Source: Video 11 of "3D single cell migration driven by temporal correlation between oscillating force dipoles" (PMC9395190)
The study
The authors film single fibroblasts moving inside a soft, porous 3D matrix made by other fibroblasts (cell-derived matrix, CDM; cells removed by lysis), follow how cells move and deform the matrix, and test how drugs acting on the cytoskeleton affect migration.

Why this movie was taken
It belongs to a set of inhibitor experiments. Blebbistatin, which inhibits myosin II ATPase activity, is used at 25 µM (printed in the frames); the caption says it is added at time 0. Drug-containing medium was added to the running experiment without removing the old medium. The cells are presumably NIH3T3 fibroblasts, the paper's main line. Single grey-scale panel, apparently transmitted light (bright-field or phase contrast; exact mode not stated for this movie), with no fluorescent marker shown. The mottled background is presumably the matrix. Printed clock in hh:mm, 00:00 to 15:00; exact frame interval not stated. Scale bar 25 µm.

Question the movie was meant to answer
How do the shape and movement of a cell in the matrix behave over time in the presence of blebbistatin?

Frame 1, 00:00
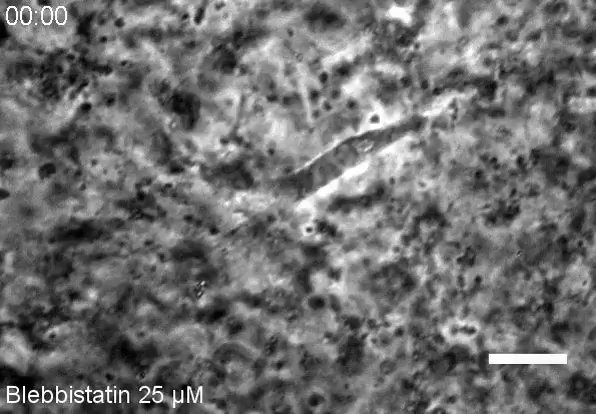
A single fibroblast, presumably NIH3T3, sits within a soft, porous matrix laid down by other fibroblasts and stripped of its makers by lysis, so the mottled texture around it is probably fibrous matrix and remnants rather than living neighbours. In such matrices a fibroblast normally moves by extending actin-driven protrusions at one end, gripping fibres through integrin adhesions, and pulling with myosin II filaments that slide actin. This contraction tensions the matrix, draws the body forward, retracts the rear and helps keep the two ends coordinated.

Blebbistatin holds myosin II in a weakly actin-bound state, so it removes contraction while leaving actin polymerisation largely able to continue. The experiment therefore asks which parts of shape and movement need pulling force: protrusion could persist while rear retraction and body translocation fail.

At time 0, when the drug is only just added, the cell is smooth, straight and already asymmetric. Its body, roughly 50 µm long, is broad and blunt at one end and tapers to a point at the other, and a small granular structure near the middle may mark the nuclear region. This form fits a tensed, polarised cell and serves as the near-untreated baseline. The blunt end is the likelier front, but one frame cannot prove it, and without a label neither myosin activity nor matrix strain can be read directly.

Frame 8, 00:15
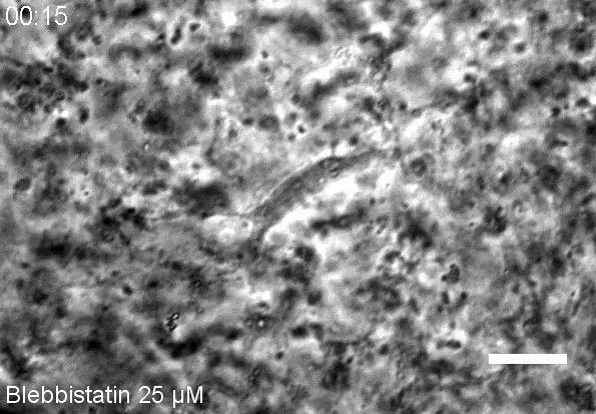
The fibroblast is losing its straight, taut outline within minutes of drug addition, as expected if myosin II tension is fading. The body bends into a shallow arc. From about 00:06 to 00:09 its blunt lower end resolves into two thin processes with a concave edge between them, suggesting that adhesions hold these points while actin polymerisation continues, although refocusing may have revealed part of this.

Most of the apparent displacement is shared by the surrounding matrix, so it is not migration. Relative to the nearest matrix marks, the granules near the nuclear region advance only about 4 µm toward the forked end, making this the probable front.

The matrix also does not move as a rigid sheet: marks on either side of the cell spread apart by a few micrometres. That would fit elastic recoil of fibres the cell had been pulling on, but swelling after medium addition or stage and focus drift could contribute. The cell stays elongated and does not round up, so it remains anchored.

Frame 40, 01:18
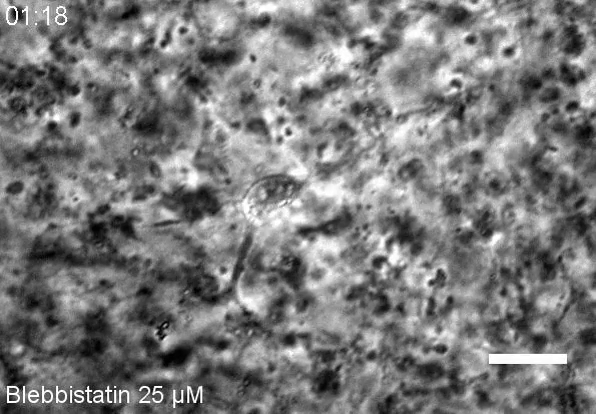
The fibroblast is separating into a leading process and a rounded body, a shape expected when actin-driven protrusion outlasts coordinated contraction. The lower branch of the fork lengthens quickly, already a distinct stalk by 00:24, and reaches about 20–25 µm by around 00:45–00:54. It then stays roughly that length, its forked tip probably held by matrix adhesions. The upper branch does not grow with it, but persists as a fine thread running past the dense matrix patch beside the cell. This supports the forked end as the front, with one arm winning.

The rear still draws in: the trailing taper shortens throughout and by 01:18 little more than a faint thread can be left. Corrected for matrix drift, the spots inside the presumed nucleus advance roughly 9 µm, so body movement has slowed but not failed. Residual myosin activity, elastic recoil or weakened rear adhesion could explain this.

The body shortens to about 20 µm and bulges, with nucleolus-like spots inside and refractile vesicles gathering at the base of the process. Possibly the nucleus is held up at this narrow neck because too little contractile force remains to push or pull it in.

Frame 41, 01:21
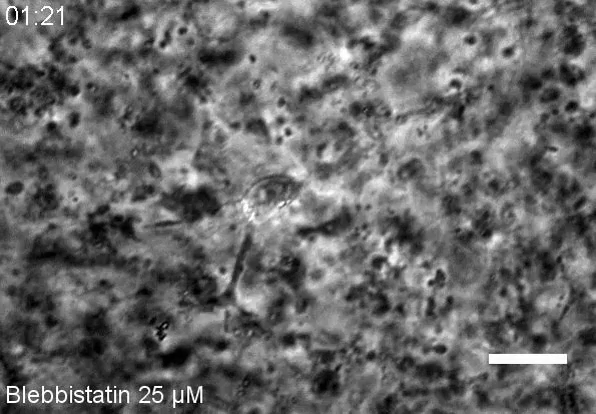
The fibroblast essentially holds its shape over these three minutes: a compact body connected to a long, thin, anchored process. The stalk keeps its length and position against the neighbouring matrix marks, and the body makes no clear advance. This suggests that an adhered process alone does not quickly draw the body along when myosin II is inhibited, although three minutes is too short to call migration stalled.

The upper arm of the original fork is still there as a fine thread running sideways from the vesicle-rich base past the dense matrix patch. It has kept this place since about 00:15, so it is not a new branch. It is more likely an arm that was left thin and anchored while the other one grew, although part of its far end could be a matrix fibre. The refractile vesicles still cluster at this base, with the presumed nucleus behind them.

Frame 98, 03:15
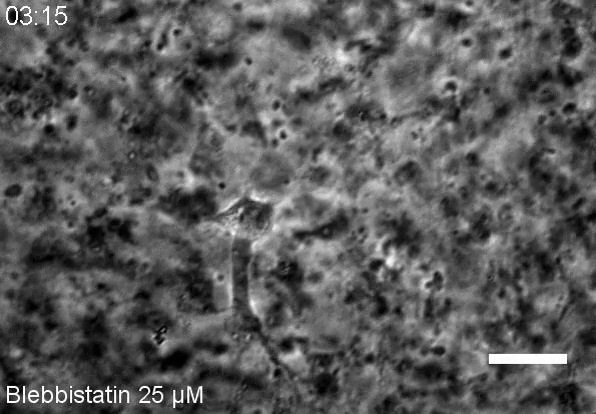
The fibroblast keeps extending and branching its front while its body follows in steps, so translocation is slowed but not abolished under blebbistatin. Two processes compete at the stalk's anchored end. A sideways one extends first, to about 15 µm by 01:36–01:57. A second then grows out at an angle to it and reaches 20–25 µm beyond the fork by 02:21–02:36, while the sideways one shrinks from about 02:09 and fades after 02:36. The fork shifts toward the surviving process and the stalk straightens, as if adhesions there are winning.

The body creeps forward until about 01:57, nearly pauses, then advances roughly 5 µm between 02:36 and 02:54, becoming smaller and more angular. Meanwhile the stalk roughly doubles in width to about 6 µm, so cytoplasm is probably moving into it, although the nucleus appears to remain behind the neck. Residual contraction or release of rear adhesions could drive the step.

A thin trailing tail, still seen at 02:54, is no longer clear by 03:15, so the rear finishes drawing in late in this interval. The body's corner points along the side thread toward the dense matrix patch, which supports that thread being cellular.

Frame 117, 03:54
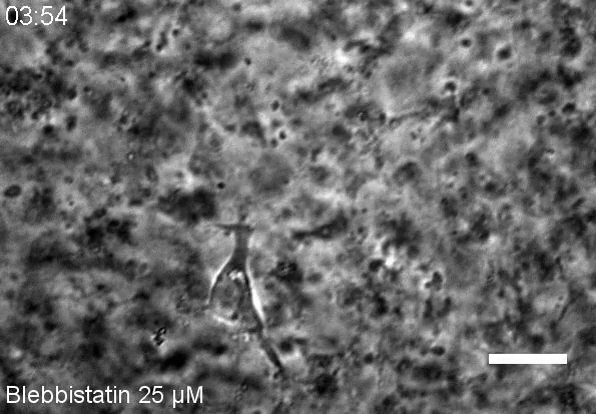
The fibroblast moves its bulky body through the neck into the anchored front process, showing that body transport can still occur in blebbistatin. The body first rounds into a dome behind a widening stalk, with little advance. Between 03:24 and 03:33 it slips roughly 15 µm into the stalk, which swells around it, then advances about another 10 µm more slowly toward the fork. This delay and sudden release fit a nucleus held at the constriction. By 03:54 a nucleus-like outline lies near the fork with refractile vesicles behind it, reversing their earlier order. Residual myosin, cortical or matrix elasticity, or traction at the front could supply the force; the frames cannot distinguish these.

The rear lags, thinning into a T-shaped remnant that moves only about 6 µm, so its adhesions probably persist. One arm of the T lies along the old side thread, which now acts as a rear anchor: an arm of the first front has become part of the rear as the body passed it. The long front process gains no clear length, so this step is mainly the body catching up.

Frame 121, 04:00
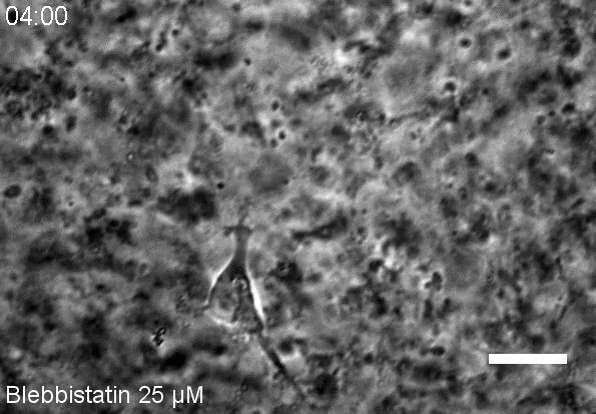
The fibroblast is now working at both ends: it lets go of one rear anchor and resumes protrusion at the front, while its bulky body mostly stays put. By 03:57 the longer side arm of the T-shaped rear has shortened by about 4 µm, leaving a small knob, and then changes little. Such a quick, partial withdrawal would fit an adhesion giving way and the arm recoiling elastically, though residual myosin could also pull it in. The rest of the rear moves only about a micrometre, so other attachments probably still hold.

The front process grows a fine tip, adding roughly 5–8 µm by 04:00, consistent with actin polymerisation continuing under blebbistatin; a change in focus could exaggerate this gain. The refractile vesicles shift about 3 µm forward from the rear neck, so cell contents are still moving forward, but the nucleus-like outline and the body's front margin barely advance.

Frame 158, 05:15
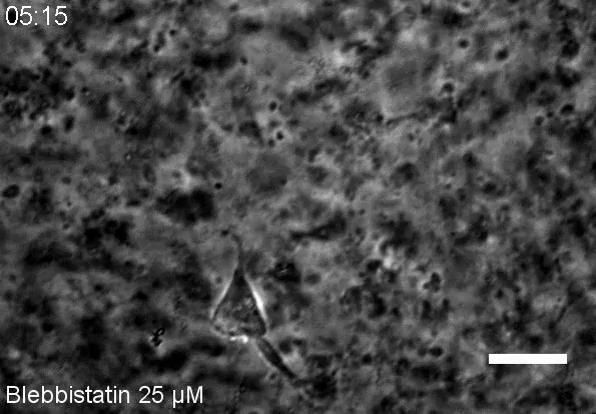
The fibroblast is emptying its rear stalk while its body stalls against the anchored front process. Between 04:00 and 04:24 the T-shaped rear narrows from about 4 µm to a faint strand, and its crossbar is lost from view. Cytoplasm has probably drained forward, leaving a thin tether. The hooked strand behind the body at 05:15 suggests that an attachment persists rather than full release, although better focus or a new rearward protrusion could also explain its reappearance.

The body becomes a blunt triangle. Its leading face advances only about 3–4 µm and its rear apex hardly moves, while refractile vesicles shift several micrometres forward from the rear neck. The nucleus-like outline is hard to follow at first but shows again as a ring close to the leading face around 05:00, so the nucleus probably waits just behind the next neck.

The front process thickens without clear lengthening, so cytoplasm or flattened membrane may be filling it. Its narrow junction with the broad body could be another constriction. Slow transport through it would fit weak myosin II contraction, but matrix pore size could contribute.

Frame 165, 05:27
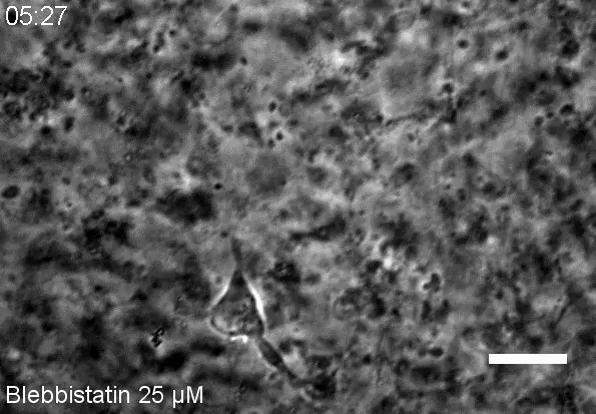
The fibroblast is rebuilding its rear into a thicker process while its body stays almost stationary. The thin, hooked strand behind the body holds until 05:18. It then loses its hook, and by 05:24 it has become a straighter spike about 2–3 µm wide, broadest toward its far end. It keeps this form at 05:27, with little gain in length.

This weakens my earlier reading of the strand as mainly a drained tether. Cytoplasm is probably re-entering it, perhaps with actin polymerisation spreading the tip along a matrix fibre. In other fibroblasts, myosin II contraction helps keep the rear from protruding, so renewed activity there would fit poorly coordinated ends under blebbistatin. Backflow from the body or a change in focal plane could also contribute.

The body's sides curve slightly inward toward this tail, but its leading face and the front process's reach barely change. Both ends are extended, without net movement.

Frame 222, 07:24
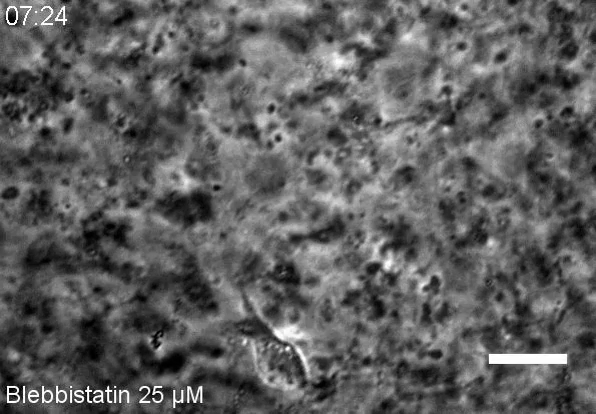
The fibroblast repeats its delayed push through a narrow neck, this time squeezing its body into the front process. The rear process I had described as rebuilding shortens by roughly 10 µm between 05:27 and 06:06, collapsing into a thick knob, so it was not sustained rear protrusion. The body rounds behind the neck as the front process thickens and barely advances until 06:30. It breaks through by 06:36, fills the process by 06:45, and by 07:24 sits roughly 20 µm forward. A rounded, nucleus-like outline again lies ahead of the refractile vesicles, supporting the idea that the nucleus limits passage.

The rear tip follows by only about 5 µm while the body moves: it is drawn back out into a thin tail, as expected if adhesions persist. The front gains little or no reach, so the body has mainly consumed its existing process. Residual myosin, front traction or elastic recoil could power this stepwise movement.

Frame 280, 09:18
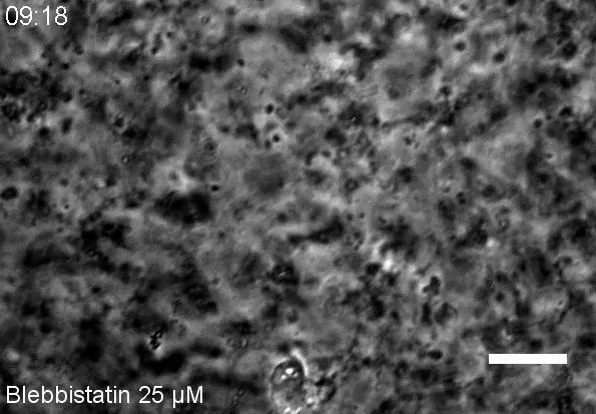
The fibroblast finally frees its rear and gathers into a compact body, so detachment under blebbistatin is delayed rather than blocked. The thin tail shortens by roughly 8 µm by 07:42 and about as much again by 08:00, leaving a short stub beside the body. Adhesion failure with elastic recoil could explain this, as could residual myosin pulling.

From 08:00 the cell slows: its rear margin creeps only about 5 µm forward by 09:18 as the stub fades. The body first becomes oval, about 13 µm across at 08:09, while refractile vesicles merge into a bright cluster near its rear. From about 08:18 to 08:48 a granular lobe then pushes out sideways by about 6 µm toward another dense matrix patch, so the cell still protrudes after its rear has come free, but across its former direction of travel. Losing the rear anchors probably lets the body round up, although tilting along the imaging axis or early mitotic rounding could look similar. The leading side reaches the edge of the view, so protrusion straight ahead cannot be judged.

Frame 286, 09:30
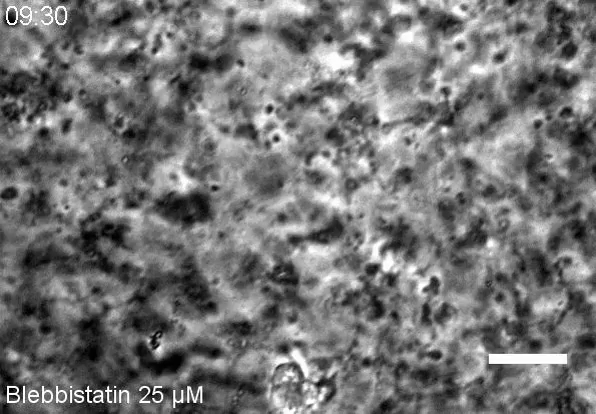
The fibroblast stays compact and almost stationary over these twelve minutes, so losing its rear anchors has not been followed by quick forward movement. Its rear margin shifts by less than 1 µm relative to the neighbouring matrix marks, and no new tail or rearward process appears. The granular side lobe is still out, so one flank keeps contact with the dense matrix patch beside it. With little contractile force available, the cell probably depends on protrusion and grip at its front, but that end lies at the edge of the view and cannot be assessed.

The refractile cluster near the rear stays in place through 09:30. It looks paler at 09:30 mainly because the whole field brightens, so there is no good sign that vesicles have dispersed. The surrounding matrix shows no clear deformation, giving no sign of a strong new pull.

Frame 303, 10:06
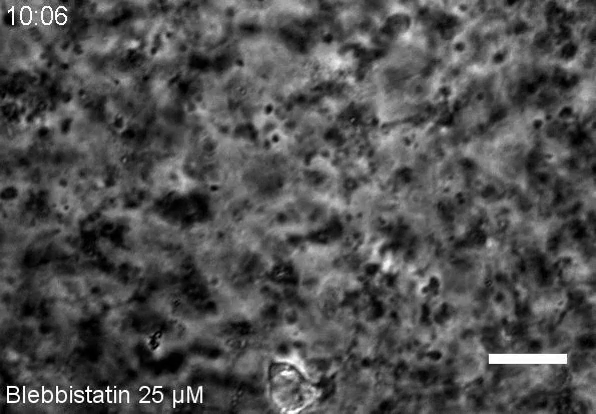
The fibroblast stays parked at the same site for another 36 minutes, changing shape without travelling. Its rear margin remains within about 1 µm of its earlier position against the neighbouring matrix marks, so even the slow creep seen before 09:18 has nearly stopped. No tail regrows, which suggests that the cell is not held back by a visible rear anchor. More probably, it lacks productive front traction or is confined by a pore, but the front is still cut off by the edge of the view.

The granular side lobe draws back by a few micrometres from about 09:42, and the body changes from a lobed form to a smoother one with an angular rear corner by 09:54. The cortex is therefore still remodelling under blebbistatin, and this side protrusion did not lead to movement. The refractile cluster stays near the rear as a bright crescent to 10:06; the field dims then, so its duller look is not a loss of vesicles. The matrix shows no directed strain toward the cell, giving no sign of strong pulling.

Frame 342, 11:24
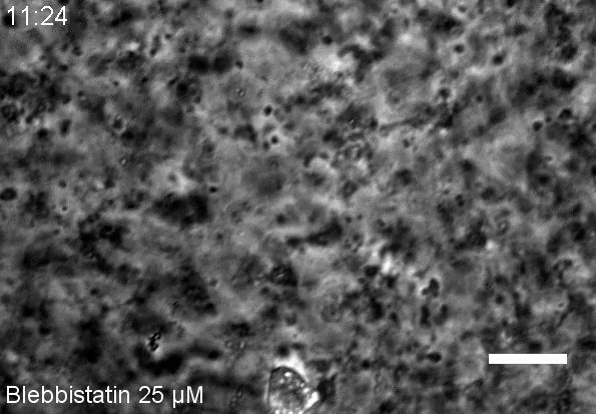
The fibroblast remains nearly parked for another 78 minutes while its contents keep rearranging, so loss of directed travel does not mean loss of internal activity. Its rear margin creeps forward by less than 1 µm relative to neighbouring matrix marks, and the body keeps its angular outline beside the dense matrix patch without regrowing a tail. Weak front traction or confinement by a pore would both fit, but the front remains out of view.

The bright crescent near the rear breaks up after about 10:24, leaving a few granules there, while strongly refractile material settles along the side facing the dense patch by 10:30–10:48 and stays. Vesicles have probably shifted toward the flank where the side lobe had been, though a tilted or thicker edge could also look bright.

Well behind the cell, a patch about 10 µm across shows curved, granular structures that look sharper by 11:24. It has flickered in this place since the first hour, changing its pattern as much in three minutes as in an hour while the matrix around it holds. Loose particles jostling in a fluid pocket, such as remnants of a lysed cell, would do this, and no cell outline is visible. The surrounding matrix shows no inward pull toward the parked fibroblast.

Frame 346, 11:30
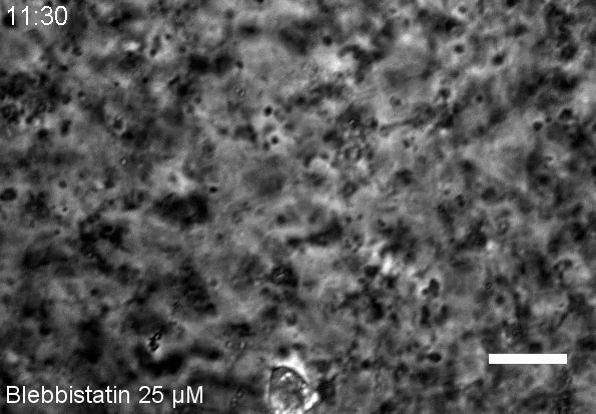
The fibroblast stays parked over these six minutes. Its rear margin and angular corner hold position against the dense matrix patch, no tail forms, and nearby matrix marks are not drawn inward. Inside the visible body, the small group of refractile granules near the rear and the bright side facing the dense patch are both still there at 11:30, with only slight shifts of single granules. So the contents keep their overall arrangement even though the cell is not travelling, and six minutes is too short to show more than that.

The granular patch well behind the cell changes its pattern again, its curved bands giving way to small grains by 11:27–11:30. This is its usual amount of change from one time point to the next, while the matrix marks beside it keep their form. Particles moving freely in a small pocket remain enough to explain it, and there is no cell outline or net displacement to suggest a second cell.

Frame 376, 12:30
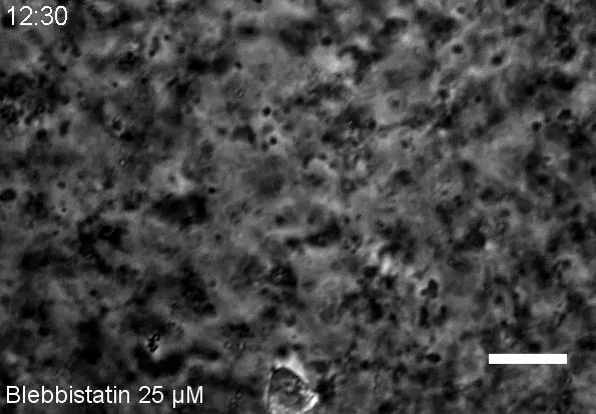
The fibroblast stays parked for another hour. Its rear margin and angular corner hold to within about 1 µm of the neighbouring matrix marks, no tail regrows, and the matrix is not drawn inward. This is expected if the cell has neither enough contraction nor enough front traction to pass a pore, although the front remains out of view. Inside the visible body, refractile granules persist through most of the hour and look duller by 12:30. The whole field dims then, and the change left after allowing for that is small, so this is not good evidence that the vesicles have changed.

The granular patch well behind the cell keeps flickering inside the same small area while nearby dark marks stay fixed. Its grains look fainter at 12:21–12:30, but its rate of change is no different from before. It gives no directed movement and no outline, so it says little about a second cell.

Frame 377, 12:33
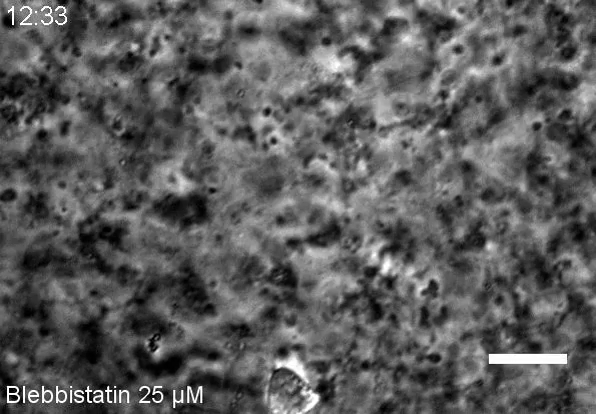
The fibroblast remains parked over these three minutes, with no visible change in its shape or attachment. Its rear margin and angular corner stay level with the same matrix marks, no tail or side process appears, and the matrix behind it keeps its pattern without being drawn toward the cell. Three minutes is short compared with the earlier waits before each forward slip, so this adds only slightly to the case for a lasting stall. It still fits weak traction or confinement under blebbistatin, with the front out of view.

The granules inside the visible body look crisp again, but the whole field brightens with them. This supports reading their duller look at 12:30 as mainly an illumination effect rather than a loss of vesicles. The matrix well behind the cell gains contrast with the same brightening, which is no sign of a second cell there.

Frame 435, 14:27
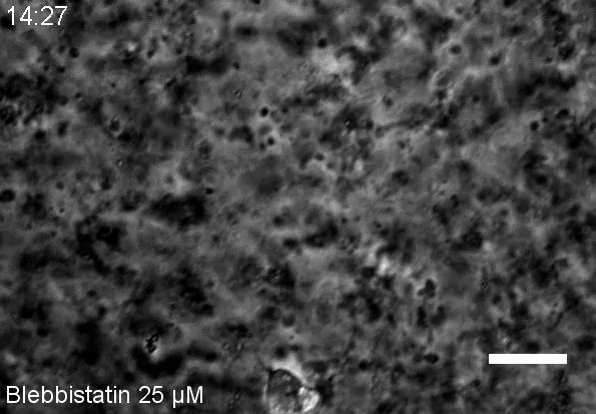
The fibroblast stays parked for nearly two more hours, making this stall of about five hours longer than the waits before its earlier forward slips. Its rear margin and angular corner keep their place to within about 1 µm once the slight shared drift of the matrix is discounted. No tail regrows and the matrix is not drawn inward. Persistent weak traction or confinement under blebbistatin still fits, but the front remains out of view.

The cell's contents stay one-sided: refractile material keeps to the side beside the dense matrix patch, where it has been since about 10:30–10:48, while the middle of the body dulls a little further until about 13:12 and then holds. The granule pattern drifts away from its earlier arrangement gradually, over tens of minutes, so slow transport or cortical remodelling probably continues inside a living cell, although tilt could contribute.

Well behind the cell, the granular patch flickers on in the same place, looking sharper around 13:51 and fainter by 14:27 without net movement, as loose particles in a fixed pocket would.

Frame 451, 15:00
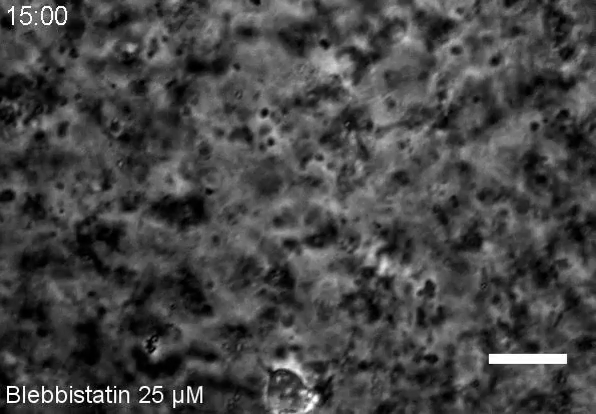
The fibroblast ends the movie still parked, with its rear margin within about 1 µm of the same matrix marks, no tail regrown and no matrix drawn toward it. Its visible outline keeps its angular rear corner, and the bright refractile side facing the dense matrix patch looks somewhat narrower, with a few granules back in the middle of the body. Vesicles probably still rearrange, though tilt could contribute.

Well behind the cell, small grains still flicker within their fixed area: a short bright strand appears around 14:45–14:51 and a dark streak by 15:00, while nearby marks hold. The patch has changed this way all through the movie without going anywhere, so trapped particles are enough to explain it and a second living cell is not shown.

Over 15 hours, the fibroblast kept protruding, slipped its body forward in delayed steps, freed its rear late and then stalled. That fits impaired myosin II-dependent coordination, but one cell with a hidden front and no matched vehicle control cannot establish that blebbistatin caused the stall.

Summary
A fibroblast in fibrous matrix moves by actin-driven protrusion, integrin grip and myosin II contraction, which pulls the body forward and retracts the rear. Blebbistatin should weaken the last step. At 00:00 the cell is straight, blunt at one end and tapered at the other. By 00:15 it bends and its blunt front forks. By 01:18 one fork arm is a process 20–25 µm long ahead of a rounded body, while the other stays as a thin thread and later becomes a rear anchor. The front branches and extends until about 03:15, while the body lags behind a narrow neck. The body then slips forward quickly at 03:24–03:33 and again at 06:30–06:45, ending roughly 60 µm from its starting place after correction for matrix drift. The rear stays tethered and detaches only by about 08:00. A granular lobe pushes out sideways at 08:18–08:48 and draws back by 10:06. From about 09:30 to 15:00 the rear margin advances by only 1–2 µm, although the contents keep rearranging slowly. The front lies outside the view.

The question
In blebbistatin, this cell loses its smooth spindle shape, forms long, thin processes and moves in delayed steps before becoming compact and nearly stationary. The movie answers the descriptive question clearly until about 08:00 and partly afterwards, because the front is cut off. The frame at 00:00 gives the starting shape, 03:54 and 07:24 show the body pushed into its front process with a lagging rear, and 11:30 and 15:00 show the stalled cell. A cell filmed without a stated drug in Video 7 also forks its front and briefly carries a compact body behind a stalk, but it regains its spindle within about 20 minutes and travels more than its own length in under 2.5 hours. The forked stalk is therefore not special to the drug; the waits of hours and the tethered rear are what differ here. Whether myosin II inhibition causes them is not settled: there is one cell, no vehicle control or long pre-drug record, and no readout of remaining myosin activity. Blebbistatin also precipitates above about 10 µM in aqueous buffer and is toxic in long exposures (PMC4886532), so the active dose may have fallen and the late stall may be partly toxicity.

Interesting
First, the body waits behind a neck, then slips through, and at 03:54 and 07:24 a nucleus-like outline lies ahead of the vesicles. The nucleus may limit passage when contraction is weak. I am moderately sure of the stepwise motion, less of the nucleus. Labelled nuclei, with altered lamin A/C or matrix pore size, would test this.

Second, the matrix spreads by about 2% in both directions within 15 minutes of drug addition, moving most ahead of the cell's front, possibly because fibres it had tensed recoiled. Medium addition or swelling could do this, but in the companion movies the matrix stretches by 2–3% along one axis after latrunculin A and shrinks by about 1% after nocodazole, so the response seems to depend on the drug. Confidence is low to moderate, with one movie each. Fluorescent matrix, cell-free regions and vehicle addition would separate these causes.

Third, the long stall follows rear release and rounding. Rear anchors may help keep the cell elongated and polarised, but confinement, cell damage or early mitosis could also explain the shape. The sequence is clear and the cause is uncertain. Laser-cutting the tail earlier, drug washout, and viability and cell-cycle reporters in a wider field would help.

